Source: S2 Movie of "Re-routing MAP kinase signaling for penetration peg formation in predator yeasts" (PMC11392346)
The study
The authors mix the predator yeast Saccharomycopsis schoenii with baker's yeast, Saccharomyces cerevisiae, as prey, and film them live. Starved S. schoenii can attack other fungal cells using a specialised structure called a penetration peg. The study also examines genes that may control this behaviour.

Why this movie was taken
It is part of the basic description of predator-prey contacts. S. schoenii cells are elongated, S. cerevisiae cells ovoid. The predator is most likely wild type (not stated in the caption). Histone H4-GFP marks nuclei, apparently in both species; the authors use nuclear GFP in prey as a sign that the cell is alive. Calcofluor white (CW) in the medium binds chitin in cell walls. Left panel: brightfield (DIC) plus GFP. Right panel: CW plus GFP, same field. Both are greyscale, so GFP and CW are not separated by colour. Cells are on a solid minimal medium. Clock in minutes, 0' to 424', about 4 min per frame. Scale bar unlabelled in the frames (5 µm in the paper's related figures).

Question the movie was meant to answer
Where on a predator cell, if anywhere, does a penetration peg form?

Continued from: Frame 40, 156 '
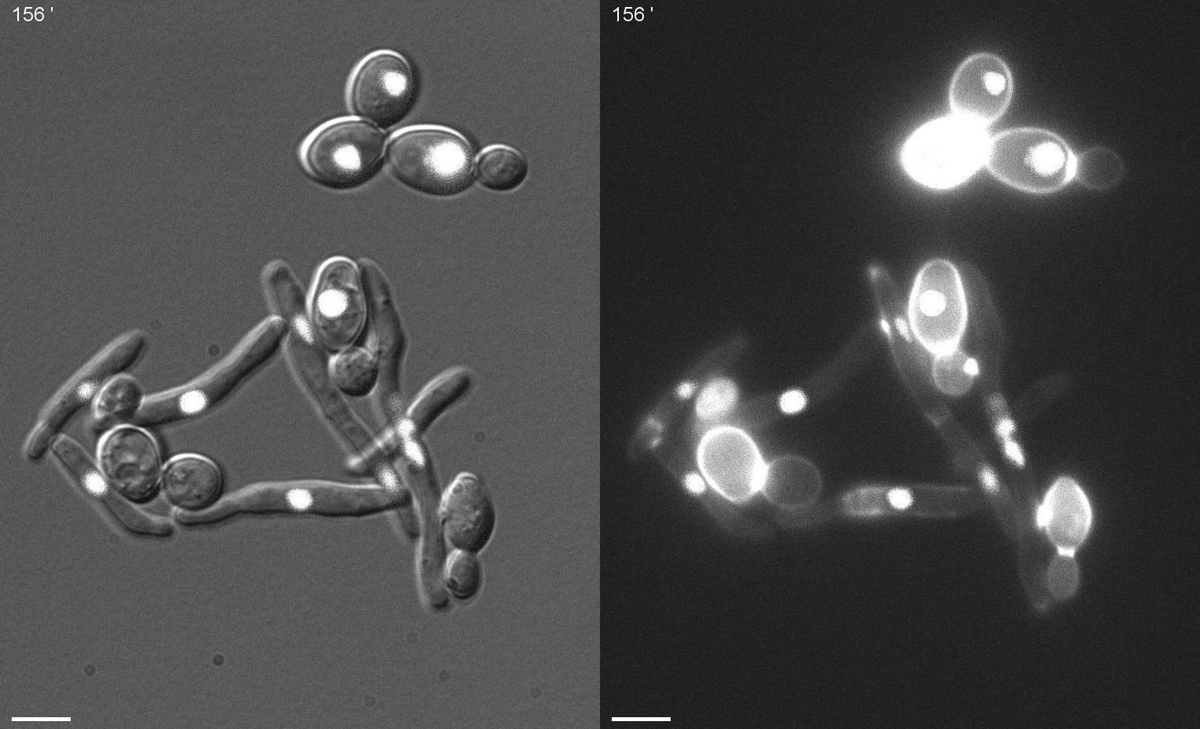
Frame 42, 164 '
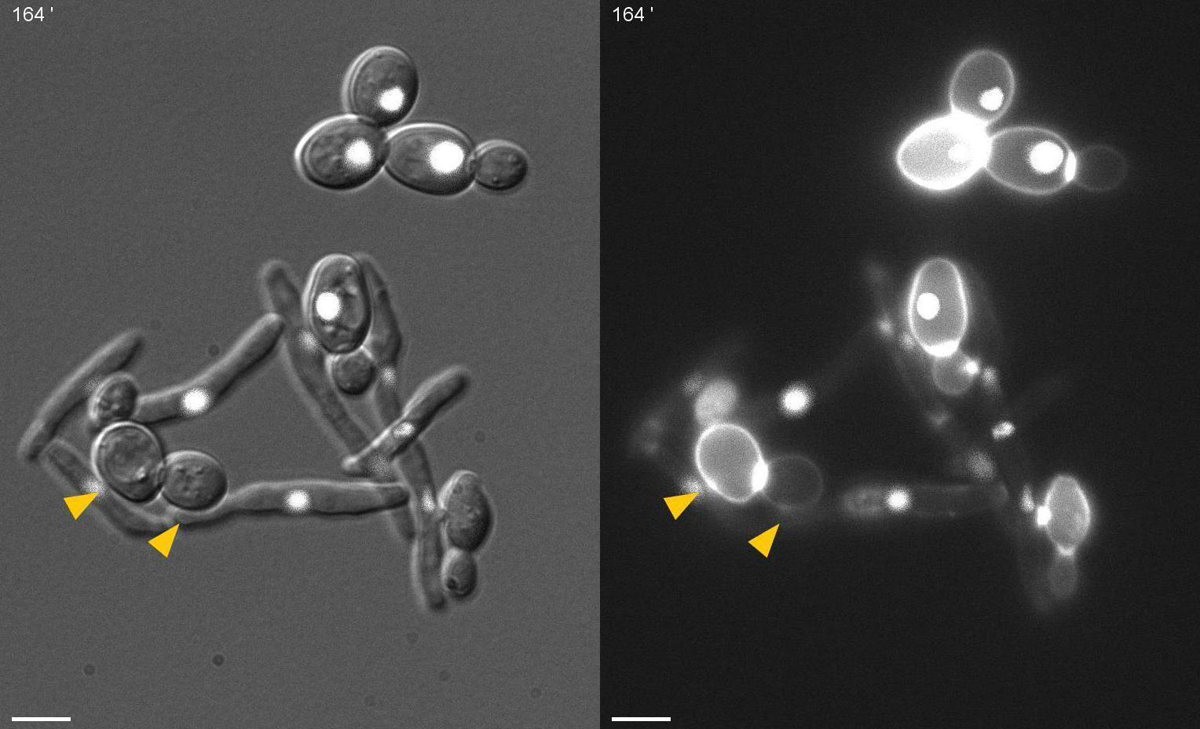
The predator flanking the two killed prey divides its nucleus. Two H4-GFP masses move steadily apart along its axis from 156' to 164', passing the stationary nucleus of the predator crossing it. One ends near the killed daughter, the other next to the chitin-rich spot on the first victim. A spindle and then cytoplasmic microtubules probably drive this. I had treated these two attackers as separate cells, but the shared division suggests one long predator made both kills. If so, one cell can attack from two flank sites, and its division after feeding fits, but does not prove, use of prey nutrients. In pure culture, minimal medium lacking methionine does not let this species proliferate (PMC6175896), although I do not know that this medium matches.

In the far-left cluster, the authors' arrows mark two predator contacts, probably new peg sites. One lies where the lower predator's flank meets the large prey, whose wall may be starting to thicken there. The other lies beneath its bud, where the pole of the predator from the right has grown under it and nearly meets the lower predator's tip, so this site is at or near a pole. The prey's contents look more granular at 164', but a shift in focus could explain this, so I cannot call it dead.

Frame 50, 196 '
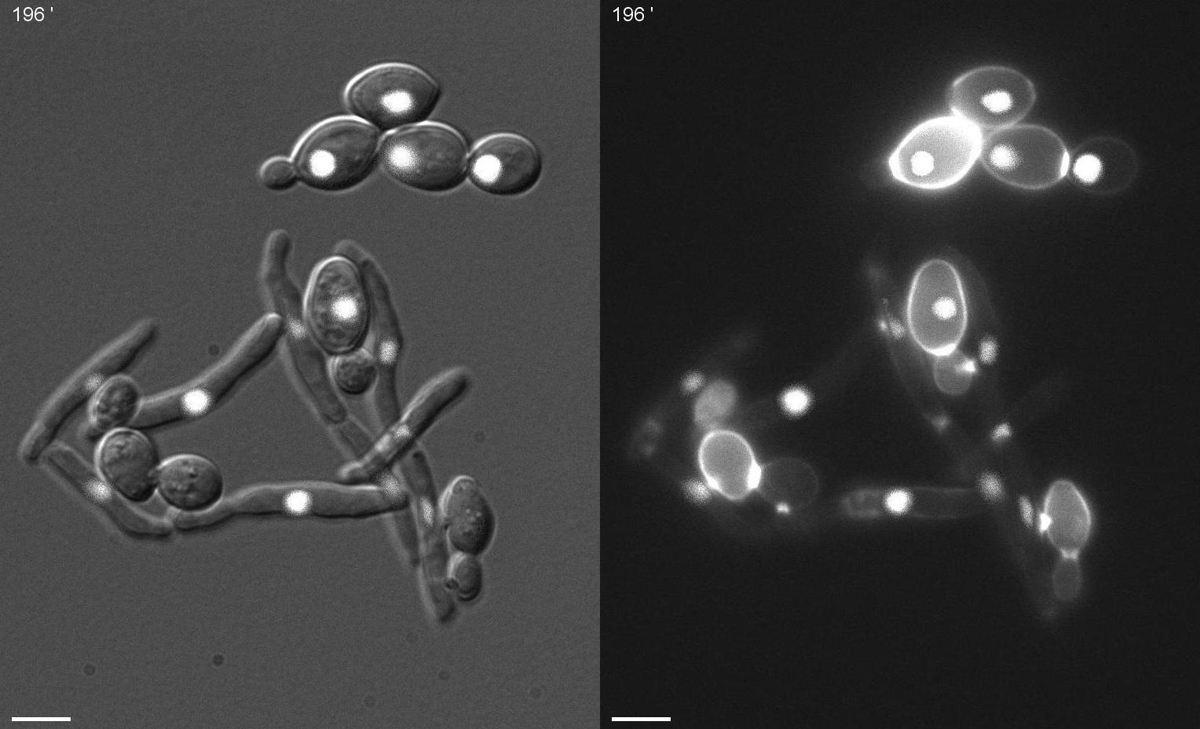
The far-left prey and its bud are probably being killed at the two marked contacts. A chitin-rich spot appears faintly where the bud touches predator at 168' and strengthens from 176' to 192'. A thickening develops on the larger prey's wall beside the lower predator's flank, partly obscured by that predator's nucleus. The larger prey forms a conspicuous clear vacuole from 168' to 180', and its bud forms one by 180'. Prey of this predator are known to vacuolarise before collapsing (PMC6175896). By 188' to 192' the larger cell has lost that organisation and shrunk, as expected if the breached membrane no longer holds turgor, and the bud's contents collapse into granules at about the same time. Without nuclear GFP, these changes are my only evidence of death, and they follow the spots by about 20 minutes, slower than in the first two kills. The bud's spot lies within about 1 µm of the pole of the predator beneath it, so this attack is probably polar.

The isolated prey keep proliferating: one divides its nucleus between 184' and 196', and its neighbour starts another bud. The line between the daughter nuclei in the predator left of the central mother is sharper, supporting a septum.

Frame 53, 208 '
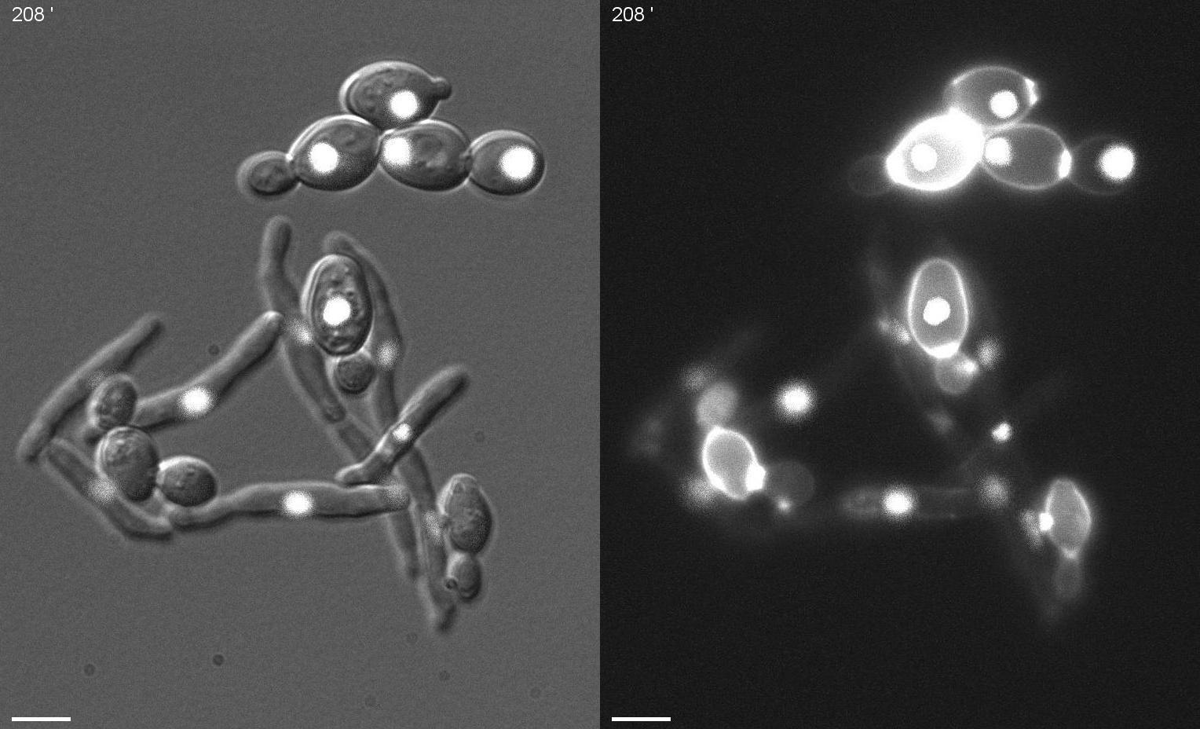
The attacked bud in the far-left cluster now follows its mother in losing volume, which strengthens the case that both are dead. It shrinks mainly between 200' and 204', its granular contents become less distinct, and its chitin-rich spot stays at the predator contact. A breached membrane would lose turgor this way. Uptake of its contents by the predator could add to the shrinkage, but no transfer is visible.

The isolated prey finish mitosis and start new cycles. In the dividing pair, a chromatin tail trails the bud's nucleus toward the neck at 200', is nearly gone by 204', and both nuclei are rounded at opposite ends by 208', as expected when the spindle disassembles. The neighbouring bud enlarges markedly, and the uppermost cell lays down a chitin-rich patch at 200' and pushes out a bud there by 208'.

The central mother, between predators, keeps a compact nucleus with no chitin-rich spot on its flanks, but shows no new bud. Its cytoplasm looks more granular, perhaps from stress or a shift in focus.

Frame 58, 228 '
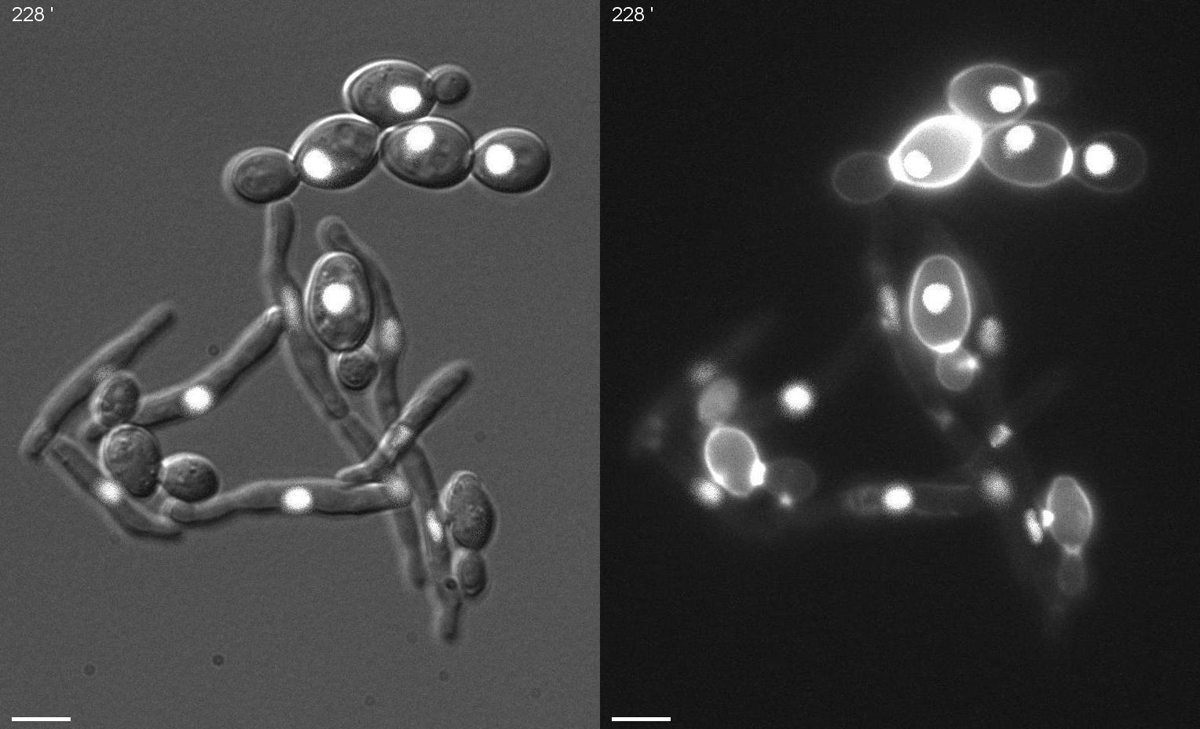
Predators resume polar growth. The first attacker's lower pole, beside the first victim, stayed still through the kills, but it has extended steadily since about 196' and now projects as a new, narrower tip. Earlier work likewise reports that this predator stops apical growth during attack and resumes it after a successful one (PMC6175896). The tip of the predator left of the central mother advances by roughly 1.5 µm. Meanwhile the leftmost prey's bud enlarges toward it, so the two nearly touch, or just touch, by 228'. The predator on the other side also lengthens. The new near-contact shows no chitin-rich spot, and that prey group is losing its value as an uncontacted comparison. The far-left bud was hit at or near a pole, so a growing tip could become an attack site.

In the killed daughter, the chitin-rich spot now has an inward extension, seen as a short rod from about 224', as expected of a peg or of chitin around one. In the leftmost prey, the nucleus shifts toward the bud neck, probably preparing for mitosis. The recently divided pair's nuclei move inward from opposite ends, as expected once a spindle no longer holds them apart.

The central mother's nucleus stays compact. The neighbouring predator's nucleus moves alongside its flank and lengthens, yet no attack spot is visible there.

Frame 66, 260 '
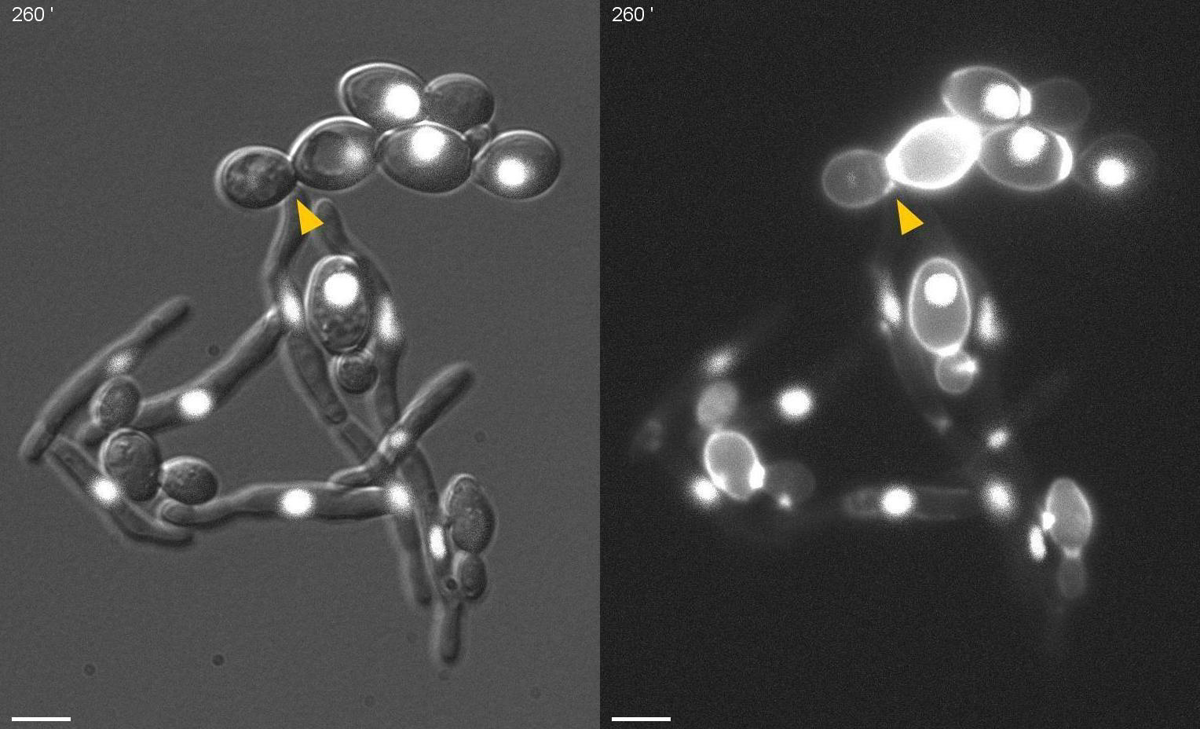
Another kill takes place, the third in a prey with nuclear GFP, and apparently from a predator's pole. The tip of the predator left of the central mother reaches the leftmost prey's bud beside its neck. That bud receives a nucleus by 240', probably through mitosis, though the mother's remaining chromatin is faint and probably out of focus. Its H4-GFP stays bright through 248', shrinks by 256' and is only a trace at 260', with granular cytoplasm around it. The wall keeps its outline, as in the earlier kills. At the marked contact, a small chitin-rich projection is clear by 260', probably the peg or a prey wall response. A growing tip can therefore apparently switch to attack, so pegs are not restricted to flanks.

The mother's fate is unresolved. The first attacker's lower pole keeps elongating, by about 2 µm over this interval, after its two kills. Elsewhere, the uppermost prey's bud enlarges strongly, and the central mother keeps a compact nucleus despite predators on both sides.

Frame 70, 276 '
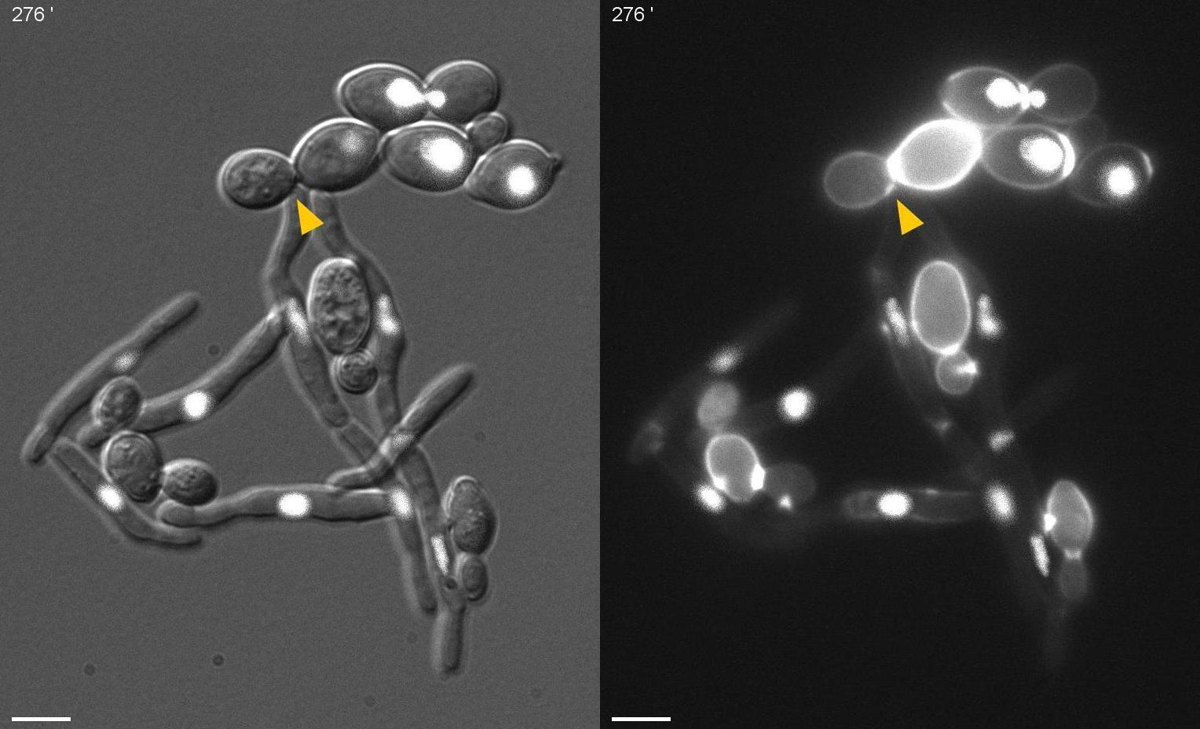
The central prey mother, which had survived predator contact for more than four hours, now dies. Most of its bright H4-GFP nucleus is lost between 260' and 264', only a trace remains by 272', and nothing by 276', while the cytoplasm coarsens into granules. The wall stays sharp and the predators' nuclei beside it stay bright, so focus does not explain the loss. The speed and pattern match the earlier kills, so a peg probably breached it. From 268' a faint chitin-rich spot, about 20% brighter than the neighbouring wall, marks the side facing the left predator's flank. It is the likely entry site, but it becomes visible just after the nucleus starts to fail rather than before, so breach need not wait for a visible deposit, or the first peg lay above or below this plane. The granularity I noted at 208' may have been early stress.

The third victim's bud shows no recovery. Its mother loses its clear vacuole outline and its dim H4-GFP fades further, which could be decline or focus. Farther from predators, the uppermost prey enters anaphase, its chromatin crossing the neck at 276', and the rightmost prey starts a bud from a new chitin patch.

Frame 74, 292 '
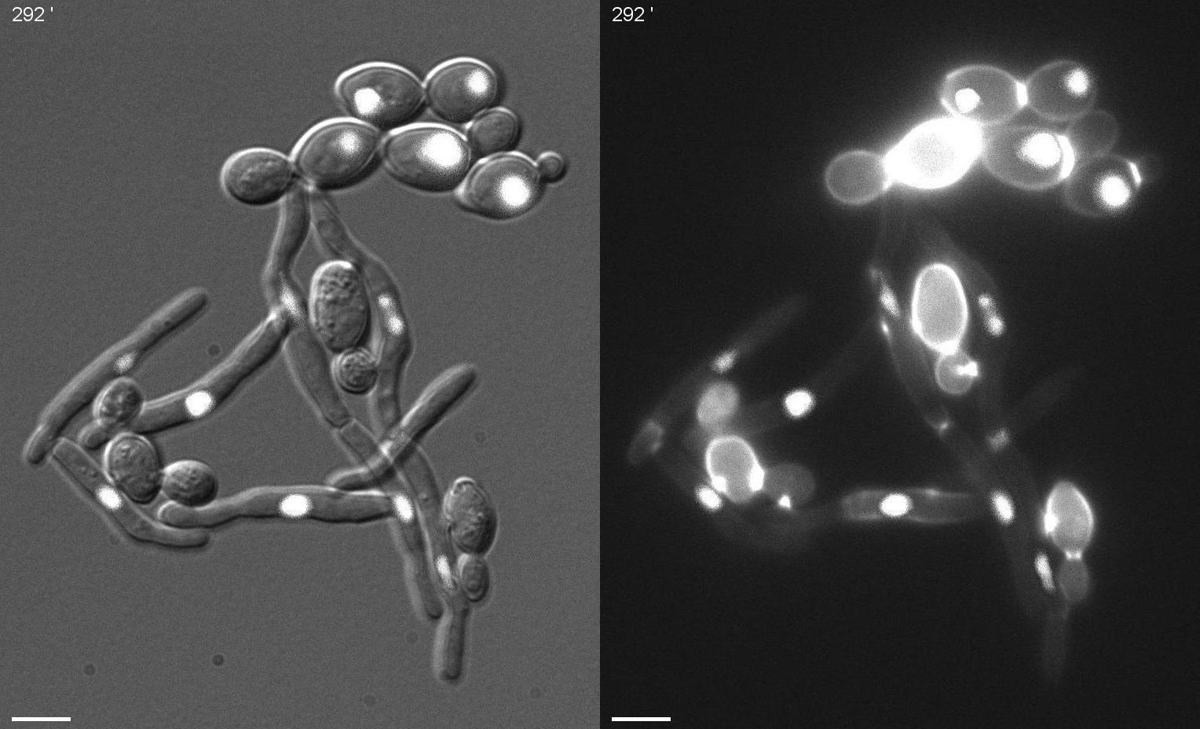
The third victim's mother still has a nucleus, which corrects my suggestion that she was declining. Her H4-GFP is almost absent at 276', but a compact mass becomes clear by 288' and remains at 292'. The predators' nuclei blur over the same frames, so it had probably been out of focus. She sits beside an attacked bud without sharing its fate, as the central mother did after the second kill, probably because a septum already separated their cytoplasms. Her brighter Calcofluor at 292' coincides with a brighter image and is no sign of death. The tip of the predator to the right of the central mother has meanwhile crept to the wall beside her neck, and by 292' a small refractile projection stands between them, so she may be under attack.

The uppermost prey completes anaphase: a chromatin bridge spans the neck at 280', and two separate nuclei follow by 284'. Its neck chitin has been a solid bar since well before mitosis, so it does not time the septum. The rightmost prey's bud enlarges clearly.

The third victim and the central mother show no nuclear recovery. The faint chitin-rich spot on the central mother's wall, facing the left predator's flank, persists in place.

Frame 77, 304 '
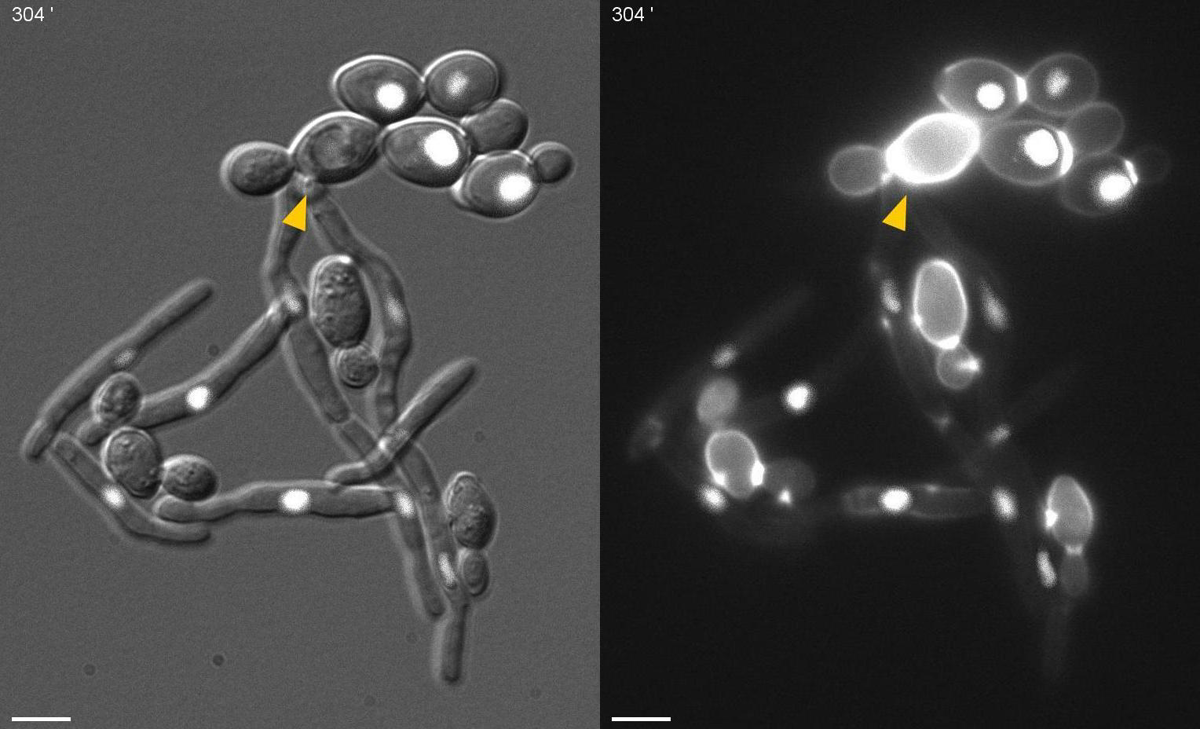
The third victim's mother is now killed in turn, probably by the growing tip of the predator to the right of the central mother, which had reached the wall beside her neck. Her H4-GFP nucleus is still compact at 296', spreads into a faint haze by 300' and is gone by 304', as her cytoplasm loses its order within an intact outline. Adjacent prey keep bright nuclei, so focus alone does not explain this. Her separate death, more than 40 minutes after her bud's, fits a second breach rather than damage spreading through the neck. At the contact the authors' arrow marks, brightfield shows a small refractile projection bridging predator tip and prey, probably the peg. Her intense Calcofluor stain hides any chitin there, and the other predator's tip is close enough that it cannot be excluded.

The dead central mother's chitin-rich spot facing the left predator grows more distinct, strengthening the case for a flank attack by that predator. It still brightens after the prey has lost its nucleus, which favours wall made by the predator over a living prey's repair, though Calcofluor could also bind newly exposed prey chitin. The rightmost prey's bud still enlarges, so growth continues away from predators.

